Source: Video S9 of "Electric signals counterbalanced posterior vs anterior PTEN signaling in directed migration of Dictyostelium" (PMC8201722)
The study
The authors expose developed (starved, cAMP-pulsed) Dictyostelium cells to direct-current electric fields (EF) and test what PTEN, myosin II, PIP3 and actin do in directed migration.

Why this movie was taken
It belongs to a set on myosin II in the field, with and without latrunculin A (LatA), which blocks actin polymerization. Wild-type cells express myosin II-GFP (single channel, greyscale; brighter means more myosin II-GFP). The label "In Latrunculin A" marks cells in the drug; "LatA washout" marks the part after the drug is removed. The arrow runs from + (anode, left) to - (cathode, right). The matching figure gives 30 V/cm. Methods state fluorescence images every 20 s. A clock in seconds is printed in the washout part (640 sec in the last frame); whether its zero is the washout is not stated. No scale is given. Single field of view.

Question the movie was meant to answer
In an electric field, where is myosin II-GFP in the cells in LatA, and does its distribution change after the drug is washed out?

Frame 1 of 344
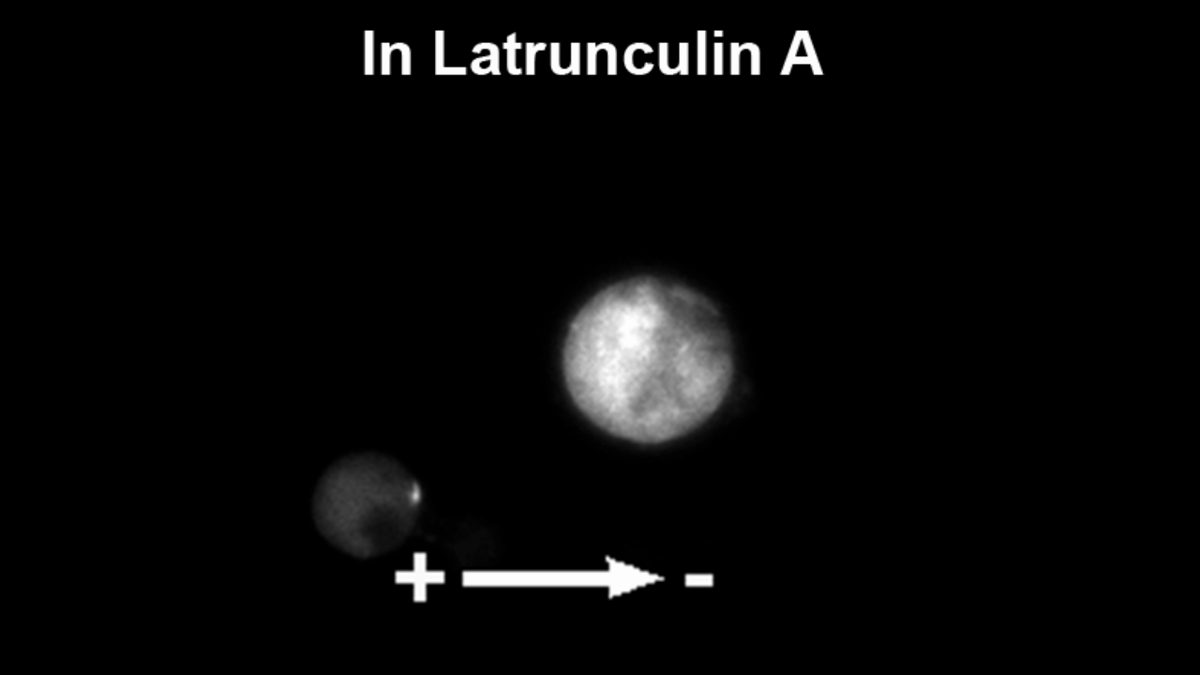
These are developed Dictyostelium amoebae, cells that normally crawl by pushing out an actin-driven front while myosin II contracts the rear. Myosin II molecules assemble into bipolar filaments that bind cortical actin, mostly along the back and sides, and heavy-chain phosphorylation returns them to the cytosol. In other work, such cells migrate toward the cathode, so the contractile rear would face the anode. LatA sequesters actin monomers and dismantles the cortex, so the experiment asks whether the field can still position myosin II without that scaffold, and what happens when actin can reassemble.

Both cells are now rounded and without pseudopods, as expected when protrusion and cortical tension are lost. In the large cell, myosin II-GFP fills the cytoplasm with no enriched cortical rim, suggesting that most of it is off the cortex. Its darker patches are probably the nucleus or vacuoles excluding the protein, and the brighter anode-side half may partly reflect cell thickness, so I would not call it polarity yet. The smaller cell expresses less, but holds a compact myosin II focus at its cathode-facing edge, opposite the expected rear. It may be a residual actomyosin cluster or a field-directed accumulation; one frame cannot distinguish these.

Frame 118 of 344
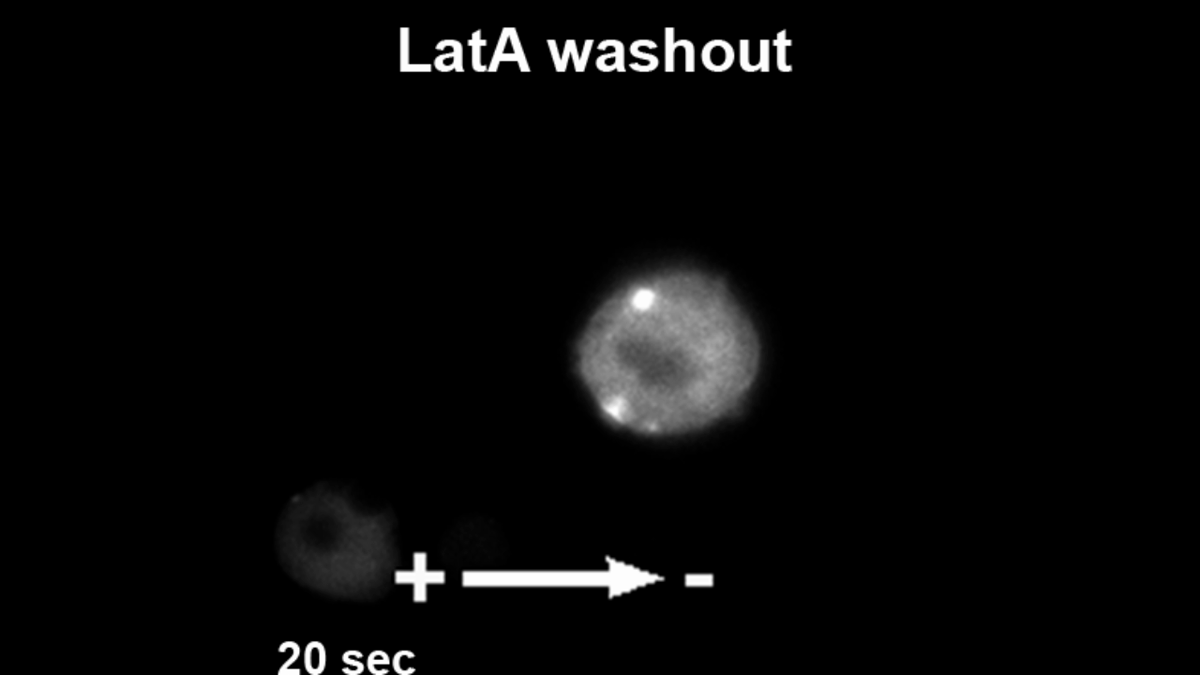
Myosin II gathers into two strong cortical clusters in the large cell by 20 s on the washout clock, mostly around its anode-facing half, probably because recovering actin gives its filaments something to bind and pull together. Small foci, however, also come and go without actin: still in LatA, the smaller cell's cathode-facing focus fades and new ones appear on its anode-facing side and flank, while the large cell carries a cortical spot on a flank parallel to the field and loses it. That argues against the first focus being a stable field-directed accumulation; the 20 s clusters differ in being far larger. The large cell's outline is also less circular and the smaller cell has a concave notch on its cathode-facing side, so both are probably regaining actin-driven shape control.

The large cell's cytoplasm dims by about a fifth, but its total fluorescence does not fall: its outline is about a fifth larger, and the clusters' excess is only about 3% of its signal. Flattening, or a change of focus, explains the dimming better than recruitment. The image held at 0 s is also the last one labelled as LatA, and both cells change size and sharpness abruptly after it, so the recording was probably interrupted for the washout. The clusters need not have formed within 20 s, and their anode bias is suggestive but not yet a settled rear.

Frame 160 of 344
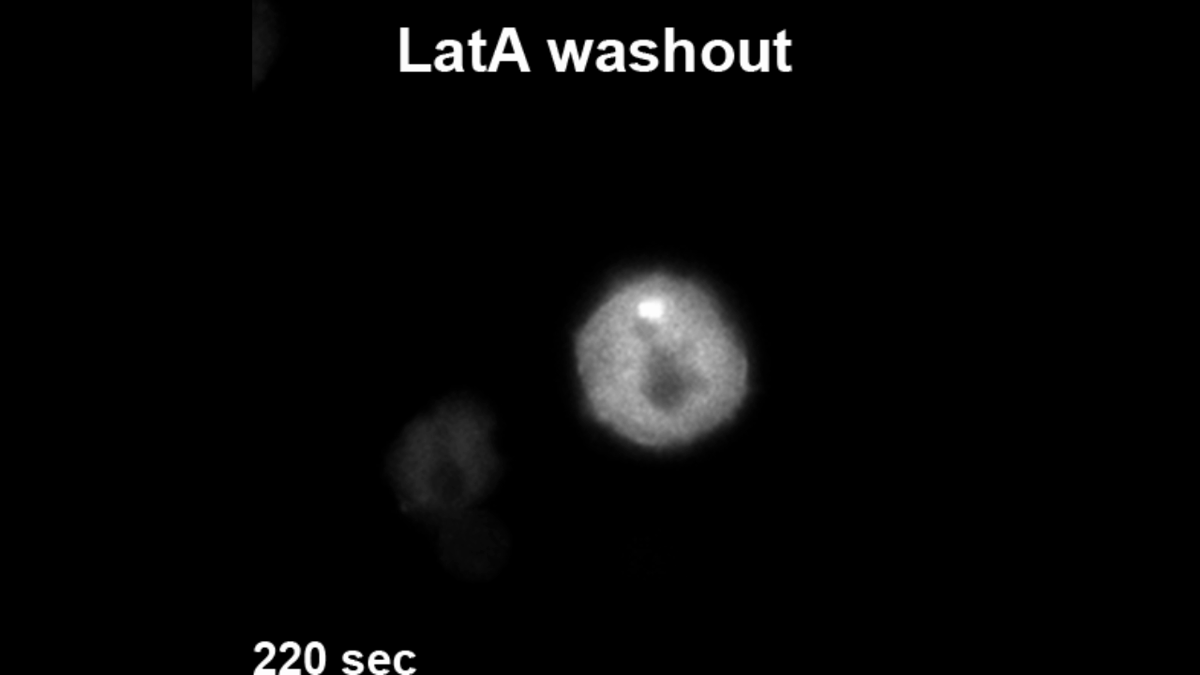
Actin-driven shape change and movement are returning before either cell has a stable myosin II rear or a consistent direction. The smaller cell first shifts toward the anode, by about a third of its diameter between 20 and 60 s. It then turns back, elongates across the field by 120 s, and travels about one cell diameter toward the cathode by 220 s, also drifting sideways, while a much fainter neighbour stays put; active crawling is therefore likelier than flow. It has no broad anode-facing crescent of myosin II-GFP, only a tiny rear-side spot at 220 s, although its weak expression could hide more.

The large cell stays in place. It pushes out a transient protrusion, a pseudopod or bleb, beside one cluster and withdraws it by 220 s. Its other main cluster, on the anode-facing side, flickers: it loosens at 40 s, is compact again at 60 s, loosens at 80 s, returns from 100 to 140 s, and has dispersed by 200 s. Filaments probably assemble and leave there repeatedly, as on a cortex not yet able to hold them, though movement out of the focal plane could contribute. The first cluster persists but now lies further inside the outline, perhaps a stable actomyosin remnant pulled inward. The earlier anode bias was therefore temporary and did not mature into a rear.

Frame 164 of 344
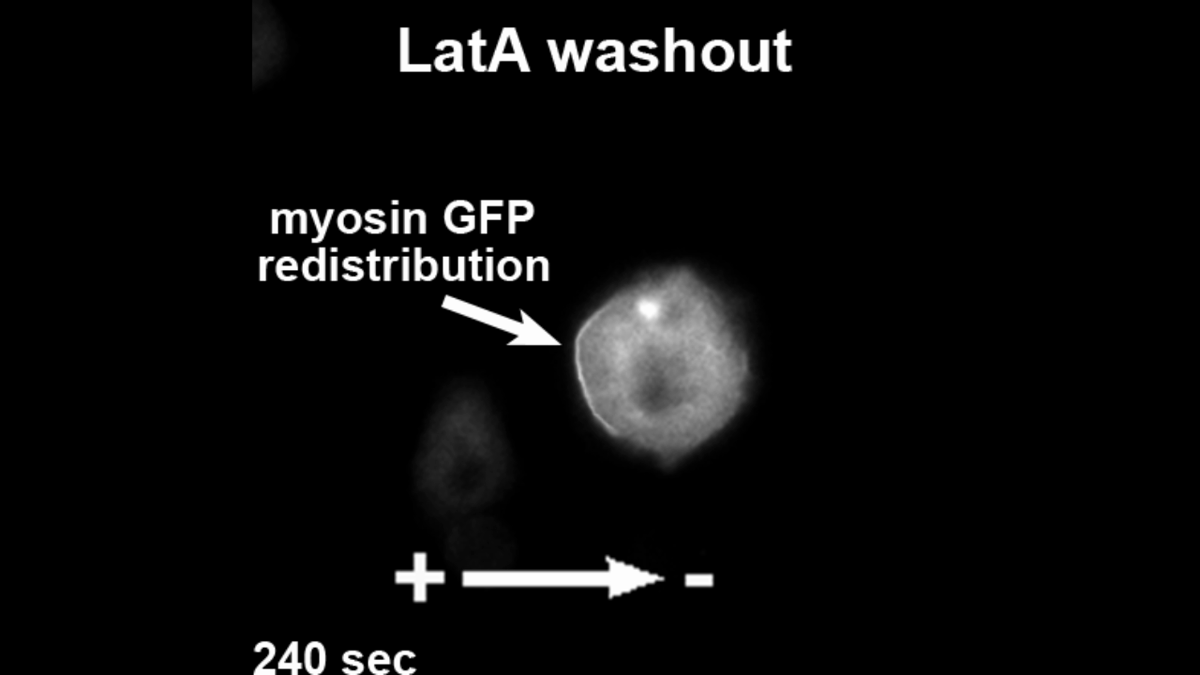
The large cell now recruits myosin II to its anode-facing cortex, the first distribution here that resembles a contractile rear. Between 220 and 240 s, a barely visible edge becomes a thin, continuous myosin II-GFP line along that side, about 1.2 times as bright as the cytoplasm beneath it, with no matching line on the cathode-facing side. Reassembled cortical actin probably now gives cytosolic myosin II filaments a continuous layer to bind. The old bright cluster stays in place, so it is unlikely to have simply moved into the rim. The rim holds well under 1% of the cell's signal, so it is too small to account for the slightly dimmer cytoplasm.

The anode-facing edge is smooth and taut, while the cell pushes out small points elsewhere, consistent with myosin II suppressing protrusion locally. The opposite edge is blurrier, but no more so than before, so an overall change of focus does not explain the new line, although a tilted focal plane could exaggerate the asymmetry. The cell has not yet moved toward the cathode, so cortical polarity here precedes net migration.

The smaller cell shifts slightly cathodeward but elongates across the field and loses its rear-side spot, without a visible rim.

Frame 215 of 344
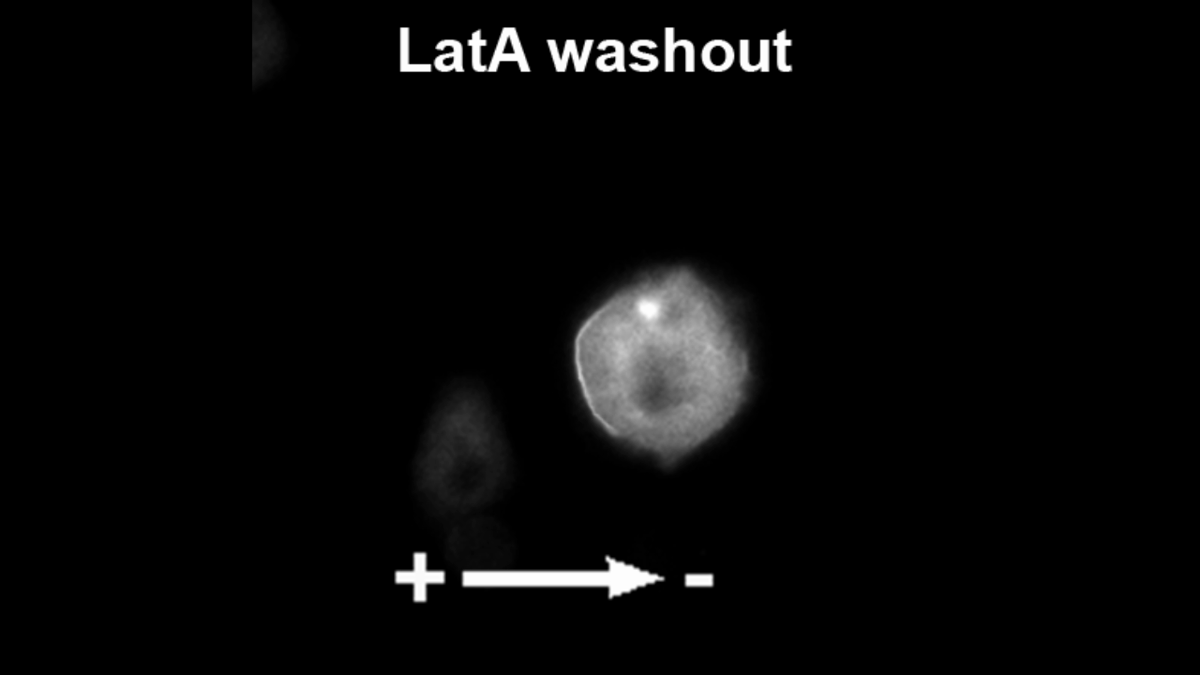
The cells show no new behaviour here, because the movie holds the 240 s image while the annotation blinks; even the fine cytoplasmic texture is identical. The unchanged rim therefore says nothing about how long myosin II stays at the anode-facing cortex, and the cells' stillness is not evidence that they have stopped crawling.

The held image does show that the large cell's recruitment is partial. Myosin II-GFP lines only the smooth anode-facing stretch of cortex and fades out before the pointed corners, while much of the protein remains in the cytoplasm and in the old cluster. This probably represents an early rear, with most myosin II not yet captured by the recovering cortex. Whether the rim lasts, spreads or drives movement toward the cathode can only be judged once the clock moves past 240 s.

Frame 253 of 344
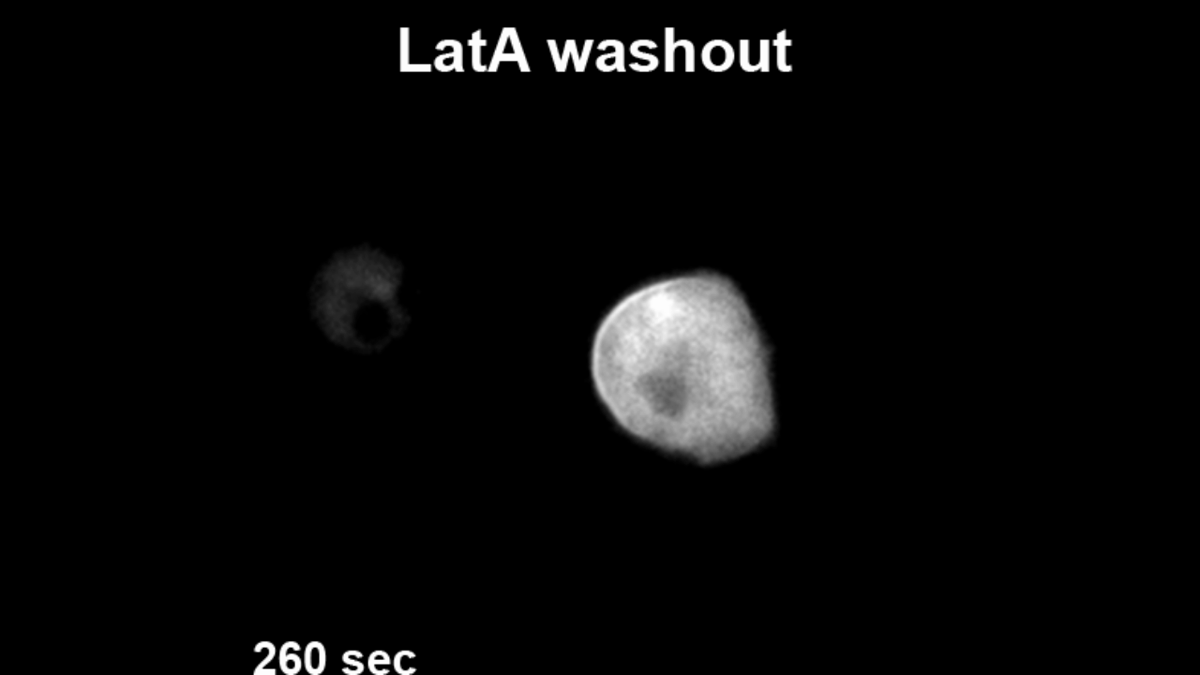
The large cell keeps its myosin II on the anode-facing cortex and extends it, so the 240 s recruitment was not a flicker. By 260 s the rim wraps further around that side as a smooth arc, while the cathode-facing edge still has no comparable line and has become a broad, nearly straight face. Recovering cortical actin probably now offers myosin II a wider binding layer, and contraction there would round the rear and confine protrusion to the opposite side. The rear edge has moved in and the front out, each by roughly a tenth of a cell diameter, while the dark interior region barely shifts. This suggests the first small cathodeward advance.

The old cluster is more diffuse, perhaps because its filaments are disassembling. The whole cell also brightens, and the faint neighbours are replaced by another cell too far away for 20 s of crawling. A break in acquisition or refocusing is therefore likely, so neither speed nor myosin II release can be inferred.

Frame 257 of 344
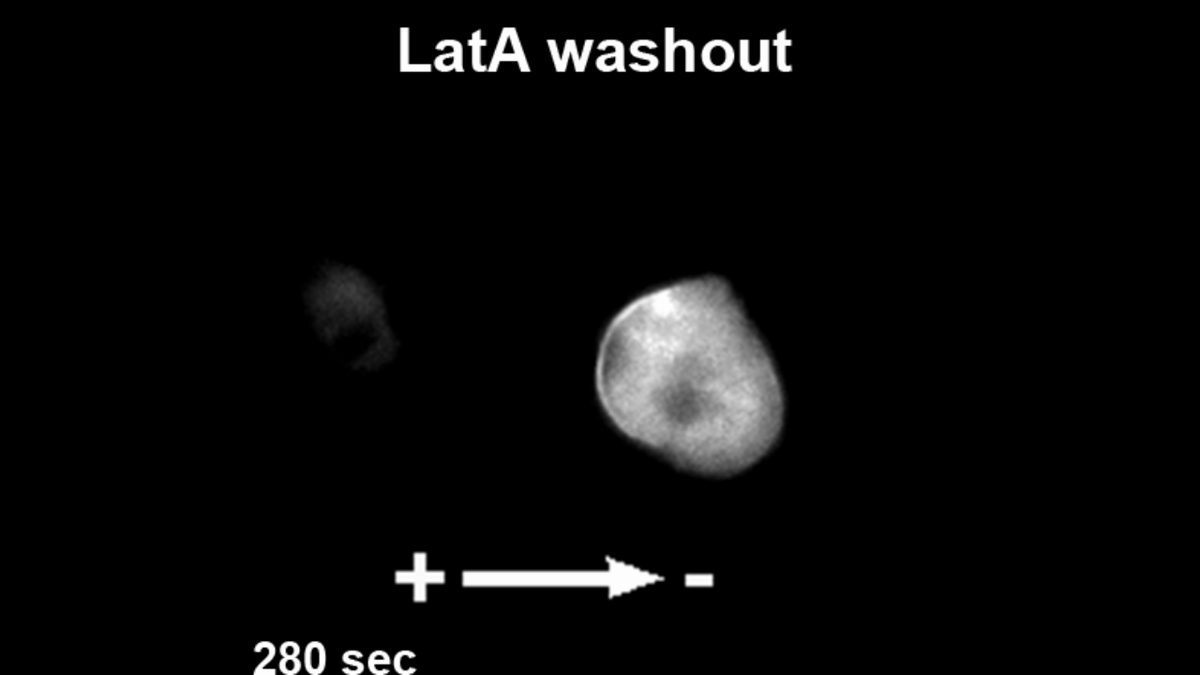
The large cell holds myosin II at its anode-facing cortex for another 20 s and edges toward the cathode, so the rear now looks maintained. The rim covers about the same arc and still has no counterpart on the cathode-facing side. That side has changed from a flat face to a rounded bulge, probably pushed out by recovering actin. Both rear and front shift cathodeward by only a few percent of a cell diameter, but the dark interior region, probably the nucleus, moves the same way, which supports early translocation of the whole cell.

A dark pocket now lies just inside the rim. Free myosin II should diffuse in quickly, so a vacuole pressed against the cortex is likelier than local depletion, and it makes the rim stand out more. The cluster looks more compact, but it stands out from the cytoplasm slightly less in total than at 260 s, so filament disassembly there remains possible.

The faint cell elongates and shifts slightly anodeward, without a visible rim, so the cells do not yet share a directed response.

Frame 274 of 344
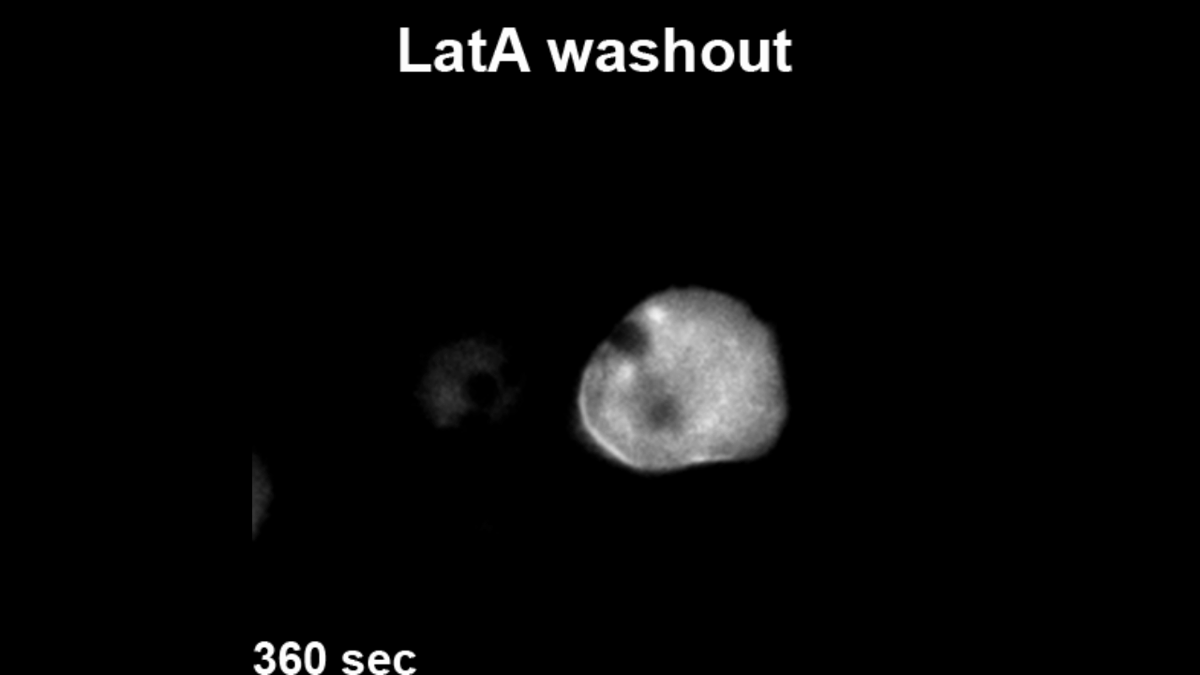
The large cell redistributes cortical myosin II instead of simply strengthening its anode-facing rear. A rimless side lobe grows until 320 s; by 340 s the cell has withdrawn it, and a continuous myosin II-GFP line covers the flattened flank. Myosin II probably bound the recovering actin there and helped pull the lobe in. By 360 s the flank line is patchier and the upper anode-facing rim has faded, while the cathode-facing cortex still lacks a rim. Because the rear edge and nucleus-like region have slipped anodeward by about a tenth of a cell diameter, the earlier cathodeward advance did not continue.

The old cluster fades step by step to about a quarter of its 280 s excess by 340 s and stays weak at 360 s. Its filaments are probably disassembling, or it is drifting out of focus; either way it is less stable than it looked.

The dark pocket vanishes at 320 s, then one appears nearer the cluster and interrupts the rim, suggesting a contractile vacuole emptying and refilling. The faint cell travels more than its own diameter cathodeward, with sideways drift, without a visible rim, though weak expression could hide one. The arrow is absent at 360 s; whether the field changed is unclear.

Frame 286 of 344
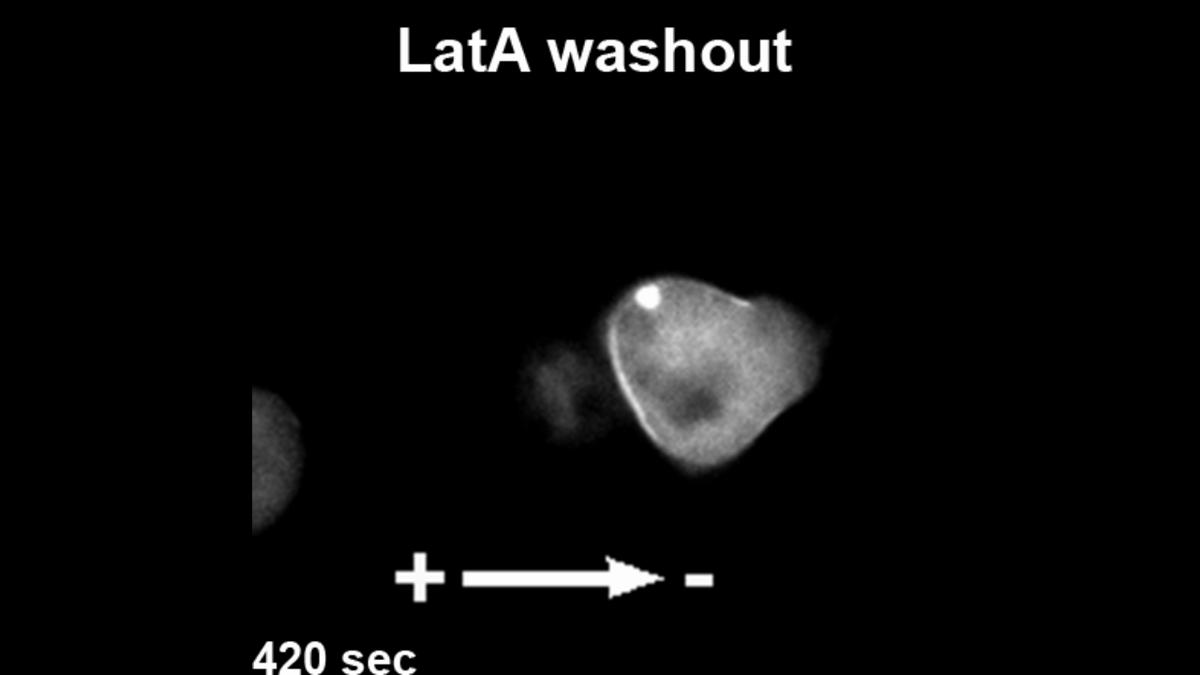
The large cell is now polarizing and translocating together: myosin II holds a continuous anode-facing rear while the opposite side protrudes. Its flank line is gone by 380 s; by 420 s the anode-facing rim is straight and unbroken, and another line runs along the opposite flank, stopping at the notch where a rimless cathode-facing lobe begins. Recovering actin probably pushes that lobe out, with myosin II contracting behind and beside it. Rear, front and nucleus-like region all advance after 380 s, by roughly a sixth of a cell diameter, resuming the stalled movement.

The cluster becomes rounder and much brighter but does not advance, so it ends nearer the rear corner, perhaps anchored in the cortex as it gathers myosin II. The dark pocket fades by 400 s, consistent with vacuole emptying.

The faint cell moves about its own diameter cathodeward, nearly reaching the large cell's rear, and a third cell enters from the anode side. Drift could contribute, but the unequal speeds and new lobe indicate active movement.

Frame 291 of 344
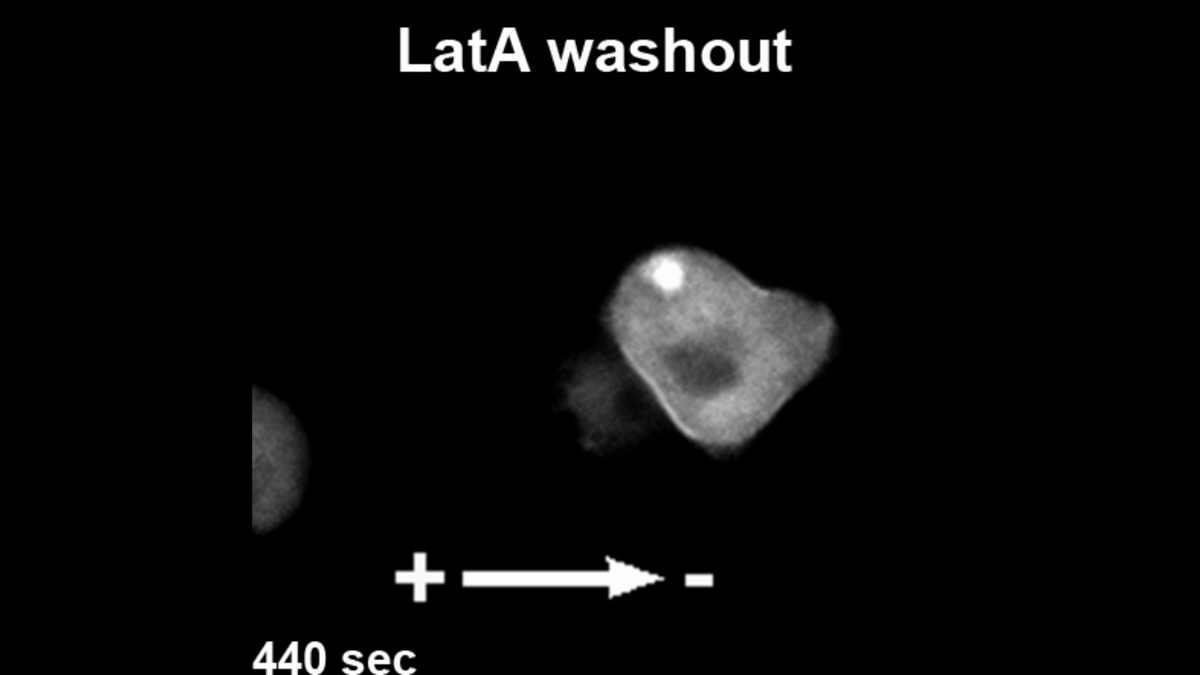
The large cell loosens part of its myosin II rear while still moving. By 440 s the upper anode-facing cortex has lost its sharp line and bulges slightly outward; the remaining rim is thinner and dimmer, confined to the lower, flattened stretch. The flank line also weakens, leaving only a faint trace near the notch. Myosin II filaments are probably leaving the cortex there, although a small focus change could contribute, since the upper edge is blurrier and the dark nucleus-like region looks larger.

The cathode-facing lobe narrows and advances slightly, still without a clear rim. Cell body, cluster and nucleus-like region shift mostly sideways to the field, by roughly a tenth to a fifth of a cell diameter, with a smaller cathodeward component. Because the cluster now travels with the cell, my suggestion that it was anchored against forward movement weakens.

The faint cell advances cathodeward to meet the large cell's rear, where the rim persists; contact might influence myosin II there. The third cell barely advances, arguing against uniform drift.

